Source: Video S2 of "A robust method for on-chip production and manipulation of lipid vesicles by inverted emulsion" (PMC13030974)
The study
The authors make cell-free lipid vesicles in a glass-bottom slide with two wells joined by a channel. Vesicles are made in well 1; molecules can be added through the oil-free well 2 and reach them by diffusion.

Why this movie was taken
It tests adding a protein to vesicles already on the chip. The vesicles are DOPC with 0.5% biotinylated PE and 0.5% DiD, a far-red membrane dye. Streptavidin tagged with Alexa Fluor 488 was put in well 2 (about 100 nM final) and mixed by pipetting there. Frames are confocal cross-sections, apparently a two-colour overlay in one panel. The colour key is not stated; cyan is presumably DiD and magenta presumably streptavidin. The clock runs from 00:00 to 01:33, one count per frame; its units are not stated, nor is the delay between injection and the first frame. Scale bar 10 µm.

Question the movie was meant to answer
How is the labelled streptavidin signal distributed relative to the vesicle over time, and does the vesicle itself change?

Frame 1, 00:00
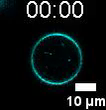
The vesicle is a closed membrane sac with no cell machinery: a DOPC shell, probably a single bilayer given how it was made, around a water-filled lumen. About one lipid in 200 carries biotin. Those lipids diffuse freely in a fluid DOPC membrane and should sit in both leaflets, but a protein arriving from outside can reach only the outer one. Streptavidin is too large to cross an intact bilayer, and its four sites grip biotin almost irreversibly. The experiment therefore asks whether protein diffusing from well 2 reaches the vesicle and is captured at its surface, and whether the membrane survives and stays sealed.

At the start, the vesicle is intact and about 23 µm across. The presumed DiD signal traces a continuous, smooth, nearly circular outline, suggesting a membrane under enough tension to suppress visible undulations. DiD is about twice as strong at two opposite poles as at the flanks between them, which probably reflects dye orientation relative to polarised laser light rather than lipid domains. Streptavidin makes no clear rim and no visible haze in the surrounding solution, so little has arrived, although faint traces on the membrane cannot be excluded. The few specks within the outline are probably small vesicles or lipid debris enclosed during formation. They look paler than the DiD rim before any protein coat exists, so a pale speck does not report bound streptavidin. The lumen is otherwise dark.

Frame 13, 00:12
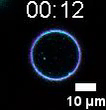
Streptavidin has now reached the vesicle and is being captured on its membrane. The streptavidin signal stays near its starting level through about 00:08, begins to rise at 00:09 to 00:10 and is strong around the whole outline by 00:12, still climbing. This lag and steep rise suggest that supply set the delay: protein had to travel from well 2, by diffusion perhaps helped by flow from mixing, before plentiful biotin lipids could bind it. The rim brightens while the surrounding solution stays nearly dark, probably because binding packs protein onto the surface far above its roughly 100 nM bulk level. Its nearly all-round coverage fits biotin lipids spread through a fluid membrane.

The lumen shows no clear diffuse streptavidin and the specks look as they did before, so the membrane still appears sealed to protein. A compact DiD-rich body lay close to the inner face at 00:06, so some lipid was probably already enclosed before protein arrived.

The vesicle stays smooth and round, without visible budding or collapse. It does begin to narrow: its diameter holds at about 23.4 µm until 00:07 and is about 2% smaller by 00:12. Osmotic water loss as the added solution arrives, or the focal plane leaving the equator, could both do this.

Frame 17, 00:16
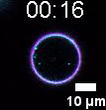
The membrane has nearly finished capturing streptavidin. Its rim signal climbs almost as steeply from 00:12 to 00:13 as in the step before, then levels off from 00:14. From 00:12 to 00:16 the gain is greatest along the flanks where DiD is weak, which fits protein coating the whole sphere while DiD supplies most of the uneven look. Streptavidin-rich spots elsewhere will show whether the display has room above the rim; for now the levelling suggests free biotin sites are becoming scarce. With only 0.5% biotin lipid, even full binding should cover a minority of the outer leaflet, roughly a tenth to a fifth by my estimate. A sparse coat on fluid lipid would explain why the vesicle stays round.

A faint streptavidin haze begins to show in the surrounding solution by 00:16, after the coat has formed, and the lumen stays darker. That contrast is what a sealed membrane should give. The enclosed specks change position and pass in and out of the optical section. The vesicle goes on narrowing slightly, to just under 23 µm, and between 00:15 and 00:16 it shifts bodily by about 1 µm, so it is probably loosely settled and moved by residual flow.

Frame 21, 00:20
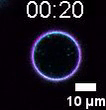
The streptavidin coat is at a plateau: since 00:14 its rim signal has stayed level relative to DiD, within the flicker between frames. Most accessible biotin sites are probably occupied. A streptavidin-rich particle passing about 15 µm away at 00:18 is not much brighter than the rim, so this interval alone cannot exclude a clipped display, nor late binding balanced by bleaching. Each streptavidin can hold more than one biotin lipid on the same membrane, yet no lasting patches form. The streptavidin fringe outside one shoulder at 00:20 was already there at 00:18 and 00:19, so it is more likely a small offset between the two channels than a domain or a bound particle.

The solution outside now carries a faint streptavidin haze clearly above that in the lumen, as expected if free protein keeps arriving and the membrane remains sealed. The enclosed specks keep wandering through watery contents.

The membrane stays round while its outline narrows a little further, to about 22.6 µm, or 3–4% below the start. The whole vesicle drifts another 1 µm or so, supporting loose settling.

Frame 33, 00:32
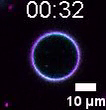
Capture on the membrane is holding at its plateau: the streptavidin rim shows no sustained rise relative to DiD from 00:20 to 00:32 and stays continuous. Much brighter streptavidin-rich particles appear in the same frames, so the level rim is not simply a clipped display. Few accessible biotin sites probably remain, and bound protein rarely lets go.

Outside, such particles, first seen at 00:18, now pass often and differ between frames; a small one touches the outer face at 00:27 and is gone by 00:28. They may be biotinylated lipid debris that has picked up protein, or streptavidin aggregates; their weak DiD signal leaves both possible. The fine haze of streptavidin in the solution also keeps growing while the rim does not, so supply no longer limits the coat. The lumen brightens slightly too but stays well below the solution outside; light from above and below the section, or a slow leak, could supply that trace.

The vesicle stays round. Its outline narrows steadily from about 22.6 to 22.2 µm. A slow change of focal plane or gradual water loss would fit better than random bobbing. The streptavidin fringe outside one shoulder recurs, as expected for a channel offset.

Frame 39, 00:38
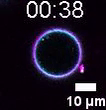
The membrane's streptavidin coat stays at its plateau, while streptavidin-rich particles keep meeting the vesicle from outside. Particles lie against or close to the rim at 00:33 and 00:34, but no bound spot persists there at 00:35. This could mean that few free biotin sites and free streptavidin pockets remain to bridge the two surfaces, or simply that the particles passed near the membrane without firm contact.

At 00:38 a larger cluster, about 2.5 by 4 µm, sits beside one flank. Its pale core suggests DiD as well as streptavidin, favouring biotinylated lipid debris, probably cross-linked by the protein, over a pure protein aggregate, although clipping could mimic this. Whether it is attached is unclear.

The enclosed specks keep moving without such strong labelling, and the lumen stays darker in streptavidin than the solution outside, still consistent with a sealed membrane. The vesicle drifts between frames but stays round, and its slow narrowing continues, from about 22.2 to 22.0 µm.

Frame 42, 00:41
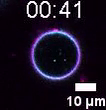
The streptavidin coat holds at its plateau while another streptavidin-rich cluster meets the vesicle. The cluster seen at 00:38 is gone by 00:39, so it was not stably held there. At 00:40 an elongated cluster touches the outer membrane end-on, and at 00:41 a smaller spot sits about 3 µm along the rim. If this is the same object, a few biotin–streptavidin bridges may tether it while it slides on the fluid lipid or tilts out of the section; a second passing particle would look similar. The membrane shows no dent or pulled tube at the contact.

The two brightest enclosed specks look pale at 00:41. Specks this pale were already inside at 00:05, before protein arrived, so their tint is no sign of leakage. The lumen as a whole stays darker in streptavidin than the solution outside. The vesicle drifts but stays round, at about 22 µm; over these few frames its diameter only flickers, so this interval neither extends nor ends the slow narrowing seen since 00:08.

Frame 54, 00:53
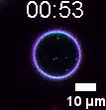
A nested vesicle comes into view inside the outer one, without an obvious streptavidin coat. At 00:46 a faint DiD disc about 2.5–3 µm across lies in the lumen, and at 00:48 a sharp DiD ring about 3.5 µm across sits against the inner face on the far side. Its streptavidin-to-DiD balance matches that of the outer membrane before protein arrived. If it carries biotin, free streptavidin has not reached it, which is strong evidence for a seal. The disc and ring may be one vesicle or two. By 00:49 the ring has left the section, so it was not firmly held.

The outer membrane keeps its streptavidin coat at the plateau. The cluster that met it at 00:40 leaves only a blurred trace at 00:42, a little farther round the rim, and is gone by 00:43, which fits a brief, sliding tether. A small streptavidin-rich particle touches one flank at 00:50 and is gone by 00:51.

The enclosed specks go from almost none in section at 00:49 to about six at 00:53, as expected for small particles wandering through a watery lumen. The vesicle stays round, narrowing slightly to about 21.9 µm.

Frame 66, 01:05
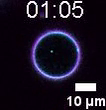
The membrane keeps its streptavidin coat at the plateau while streptavidin-rich particles touch it repeatedly. Small ones lie on the outer face in three successive frames, 00:54 to 00:56, but up to 8 µm apart along the rim, so they are probably different particles. Another touches at 00:58, and at 01:00 a larger cluster and a smaller spot lie on neighbouring parts of the rim; by 01:01 they are gone. None is visibly kept, which fits few free sites for bridging, or contacts too glancing to form bridges.

Inside, DiD-rich membrane with almost no streptavidin returns. At 00:58 a patch nearly 4 µm long lies against the inner face, and at 01:02 a smaller one lies elsewhere along it. Either could be the nested vesicle of 00:48 cut off-centre, and both remain uncoated beside a coated membrane, again supporting a seal. Bright compact specks wander through the lumen from 01:02 to 01:05, probably larger enclosed particles drifting into focus. At 01:05 a DiD-rich spot sits on the rim, on a face that cannot be told.

The outline is about 1% narrower than at 00:53, continuing the slow decline, while the membrane stays round and smooth.

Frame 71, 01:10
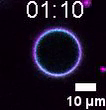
A nested vesicle returns and again argues that the outer membrane is sealed. At 01:08 a DiD-bearing ring about 3.5 µm across, like the one at 00:48, lies against the inner face with almost no streptavidin signal, beside an outer membrane that is heavily coated. If it was made from the same lipid mix, it carries biotin too, so its bare surface suggests that protein has not entered the lumen. An inward bud formed after coating, or one open to the outside, should carry streptavidin. This vesicle was probably enclosed during formation, although a bud pinched off before the coat formed would also be bare.

DiD haze near that inner face at 01:06 and 01:07 may be its out-of-focus cap. By 01:09 the ring has left the section apart from a faint haze, so it was not firmly held there. The pale speck at 01:09 resembles those present before protein arrived and does not weaken this reading. By 01:10 the lumen is empty in section.

Streptavidin-rich particles pass outside without binding. The coat and diameter are unchanged since 01:05, so no further narrowing shows here.

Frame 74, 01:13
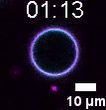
The outer membrane holds its streptavidin coat at the plateau, while the lumen again shows DiD-rich material that has stayed free of protein. At 01:11 a patch about 2–3 µm across lies against the inner face with almost no streptavidin signal; it may be the nested vesicle of 01:08 returning, though it cannot be tracked. It is gone by 01:12, so contact was again not held.

Around it, the enclosed specks go from none at 01:10 to about five at 01:11 and 01:12, then almost none at 01:13. Such joint turnover may mean the vesicle bobs through the optical section or its contents circulate, rather than each speck diffusing independently as I implied; near the equator, small bobbing would barely alter the diameter. Most specks look neutral, but leaked protein should also label the patch if it carries biotin, so a seal remains the better reading.

A bright spot on the rim at 01:13 could be a particle on either face. Streptavidin-rich particles pass several micrometres outside, and the vesicle drifts but stays round and the same size.

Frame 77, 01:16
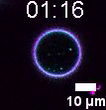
The vesicle is meeting streptavidin-rich particles again without visibly keeping them, while its coat stays at the plateau. Two such particles lie a few micrometres outside at 01:14; at 01:15 one touches the outer face and a streptavidin-rich stretch about 2 µm long appears along the nearby flank. By 01:16 the rim is even again, with only a faint trace just outside. The particles probably brushed past or left the section, although protein-bearing lipid that merged with the fluid membrane could also have spread out, depending on the unstated frame interval.

Inside, a compact DiD-rich spot sits at the inner face at 01:14, with no matching streptavidin signal, and is gone by 01:15. The enclosed specks return in steps, to about six by 01:16, which fits independent wandering at least as well as the joint turnover I suggested. The lumen holds a faint streptavidin trace but stays clearly below the haze outside, consistent with a seal. The vesicle stays round and the same size.

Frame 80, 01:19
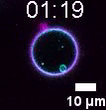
A streptavidin-free nested vesicle is back in view, again supporting a seal. At 01:19 a DiD-bearing ring about 3.5 µm across lies against the inner face, beside a heavily coated outer membrane. Its size matches the rings at 00:48 and 01:08, so it may be the same vesicle wandering through the lumen. If it carries biotin, protein still has not reached it. The pale specks beside it do not count against this, because specks looked similar before any protein arrived.

Outside, a small particle touches one flank at 01:17 and is gone by 01:18, when a larger streptavidin-rich cluster lies against the membrane elsewhere. At 01:19 streptavidin signal persists within about 1–2 µm of that contact, dimmer and blurred. The cluster may be weakly tethered and tilting out of focus, though a second passing particle would look similar. The membrane shows no dent or tube there.

The coat stays at its plateau, and the vesicle remains round and the same size.

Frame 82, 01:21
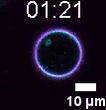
A long external contact has ended: the streptavidin-rich cluster still touches the outer membrane at 01:20, about 1 µm along from its 01:19 position, and is gone by 01:21. It was in contact for three frames and moved far less along the rim than the cluster of 00:40 to 00:42. That fits weak tethering to fluid lipid, though no bound spot or membrane dent remains, and the cluster may simply have left the section.

Inside, the nested ring is absent at 01:20. At 01:21 a DiD-rich disc about 3 µm across lies near the opposite inner face, with little streptavidin except beside a small neutral speck. It could be the same vesicle sectioned off-centre, but by my estimate simple diffusion in water would typically need several minutes to cover those 15 µm, or more than three minutes per clock count. Otherwise it is a second nested vesicle or was carried by flow, so earlier identity matches are uncertain. Either way, protein-poor enclosed membrane still supports a seal.

The coat stays at its plateau, and the vesicle drifts about 2 µm from 01:19 to 01:21, round and unchanged in size.

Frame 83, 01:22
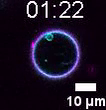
A nested vesicle is now cut through clearly, and its membrane still lacks obvious streptavidin. The DiD-rich disc of 01:21 is replaced at 01:22 by a sharp ring about 3.5 µm across, close to or touching the inner face roughly 4 µm away relative to the outer vesicle. This supports the off-centre section I suggested: the same small vesicle probably wandered until its equator met the focal plane. Diffusion alone would typically need about half a minute for that step, so slow drift of the contents remains possible. The ring shows no visible flattening against the outer membrane, giving no sign of firm adhesion. If it carries biotin, its contrast with the coated membrane beside it again favours a seal; the bright neutral speck elsewhere in the lumen says nothing either way.

Outside, a streptavidin-rich particle about 2 µm long touches one flank, on the side toward which the vesicle drifted about 1.5 µm. One frame cannot show whether it is bound. The coat, round shape and diameter are unchanged.

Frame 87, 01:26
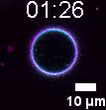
The vesicle still binds soluble streptavidin stably, while contacts with larger streptavidin-rich particles remain brief. The particle touching its flank at 01:22 is missing at 01:23, but one lies within about 1 µm of the same membrane site at 01:24 before vanishing by 01:25. A weakly tethered particle tilting out of the section could explain this return, as could a second arrival; three others were passing nearby at 01:23.

Inside, the nested ring has left the section by 01:23, again without lasting adhesion. A compact DiD-leaning spot at the inner face at 01:25, within 2 µm of the ring's earlier place, may be its edge or a separate enclosed particle.

At 01:26 two pale specks lie outside, exposed to streptavidin, yet resemble the neutral ones inside. This agrees with the pale specks seen before protein arrived: neutral colour does not tell whether a speck has met protein. The lumen remains darker in streptavidin than the solution around the vesicle, which still supports a seal. The coat, roundness and diameter are unchanged.

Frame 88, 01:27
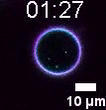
The vesicle and its streptavidin coat are stable. From 01:26 to 01:27 the rim signal relative to DiD and the roughly 21 µm diameter do not measurably change, so bound protein is neither visibly leaving nor reshaping the membrane. The vesicle moves sideways about 1.8 µm without deforming, as expected for a loosely settled, tense sac nudged by residual flow, although stage drift would look similar.

Inside, faint traces near the inner face give way to three distinct specks in the lumen, none touching the membrane. They probably wandered into the optical section, which again suggests watery contents with nothing gluing them to the wall. Their neutral colour says nothing about protein entry, but the lumen around them stays darker in streptavidin than the solution outside, consistent with a seal. Outside, the streptavidin-rich particle and both pale specks have left the section, and none is held at the coat.

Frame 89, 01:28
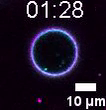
The lumen still shows enclosed lipid that has not picked up obvious streptavidin. At 01:28 a compact DiD-rich spot about 1 µm across appears 1–2 µm inside the membrane, with far less streptavidin signal than the coated rim nearby. A faint DiD haze lay at almost the same place relative to the vesicle at 01:27, so the object was probably just out of focus and has moved into the section. It could be a small enclosed particle or the cap of a nested vesicle. If it carries biotin, its lack of coat supports a seal, as does a lumen darker in streptavidin than the solution outside.

The three neutral specks of 01:27 have given way to fainter ones elsewhere in the lumen, fitting continued wandering through watery contents. Outside, a streptavidin-rich particle and a neutral speck each lie roughly 13 µm from the membrane, too far to test binding. The vesicle drifts about 1.6 µm sideways with its coat, roundness and diameter unchanged.

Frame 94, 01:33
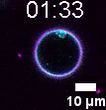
A nested vesicle travels round the inside of the sealed outer vesicle, still without an obvious streptavidin coat. It enters the section as a DiD-rich patch at 01:30, becomes a ring about 3.5 µm across at 01:31, and covers roughly a quarter turn along the inner face by 01:33. A visible gap at 01:32 argues against firm adhesion. Its steady direction hints at circulating contents, perhaps from the outer vesicle rolling, more than the independent wandering I favoured, though four frames of diffusion could look similar. The broader patch at 01:33 may be motion blur or a second enclosed vesicle.

Outside, a streptavidin-rich cluster touches the membrane at 01:32 and is gone by 01:33.

Overall, streptavidin arrived, coated the outer face and stayed. Free protein kept building up in the solution outside, while the lumen gained a fainter signal and the nested membrane inside it remained as bare as the outer one was before coating. The vesicle remains round. Its diameter has fallen smoothly from about 23.4 to 21.4 µm, beginning about when protein arrived; water loss or a slowly shifting focal plane could explain this better than measurement scatter. Nothing suggests rupture.

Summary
The vesicle is a closed DOPC membrane with sparse biotin lipids, which capture streptavidin arriving by diffusion from well 2. At 00:00 DiD outlines a round sac about 23 µm across with no clear streptavidin rim. The protein signal appears around 00:09 to 00:10, climbs steeply through 00:13 and stays level relative to DiD from 00:14 to 01:33. The lag probably reflects transport to the vesicle. The plateau fits filling of accessible sites by near-irreversible binding: free streptavidin goes on building up as a faint haze outside, so supply is not limiting, and particles brighter than the rim argue against display clipping. Late binding offset by bleaching could still look similar.

From 00:18, streptavidin-rich particles, probably labelled lipid debris or protein aggregates, pass outside. Many touch the membrane, the longest for about three frames (00:40–00:42 and 01:18–01:20), but none visibly stays. Inside, specks wander, and nested DiD-bearing membrane with little streptavidin appears at 00:46–00:48, 00:58, 01:02, 01:08, 01:11, 01:19–01:22 and 01:30–01:33. The outer vesicle stays smooth and round, without visible rupture, ending about 21.4 µm across.

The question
Distribution is clear, assuming the presumed colour key: streptavidin is nearly absent at 00:00, surrounds the vesicle by 00:12 and remains at its membrane through 01:33. In the solution outside it rises slowly from about 00:16. The lumen also brightens faintly but stays darker than the outside; out-of-focus light or slight leakage could supply that trace. Sharp nested rings at 00:48, 01:08, 01:19 and 01:31 show the same streptavidin-to-DiD balance as the outer membrane before coating, which favours a seal if they carry biotin. Binding to the outer leaflet is inferred, because confocal microscopy cannot separate the leaflets.

The vesicle keeps its round shape, but its outline narrows smoothly by about 8–9%, starting near 00:08 and mostly complete by 00:38. Whether the vesicle itself shrinks is unresolved. Rates cannot be given without clock units, and one vesicle without a biotin-free control cannot prove specificity; in other work, streptavidin did not bind stably to bilayers lacking biotin lipid [PMC9316181].

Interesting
1. Nested vesicles stay protein-poor. If they carry biotin, they are built-in leakage sensors. Moderate confidence; neutral specks are no help, since they already looked neutral before protein arrived. Test by adding a pore-former or rupturing the outer membrane: nested membranes should then gain streptavidin.

2. Streptavidin-rich particles touch the coated membrane again and again but leave the section. Few free biotin sites may remain for bridging, or encounters may be glancing. Low confidence. Test with three-dimensional tracking and a range of streptavidin doses; partly coated vesicles should hold particles longer.

3. The outline narrows steadily without visible slackening. As true shrinkage, this would mean roughly a quarter of the volume lost and about 17% less outer membrane area. In other vesicles, hypertonic deflation leaves a smaller outer vesicle with micrometre-sized inward buds after undulations smooth out [PMC10859933], so roundness does not exclude it. Buds formed after coating should carry streptavidin, though, and the nested rings here do not. A focal plane drifting almost 5 µm from the equator would also suffice. Neither is settled; the start close to protein arrival makes an osmotic effect worth testing, with z-stacks, osmolarity measurements and buffer-only injection.

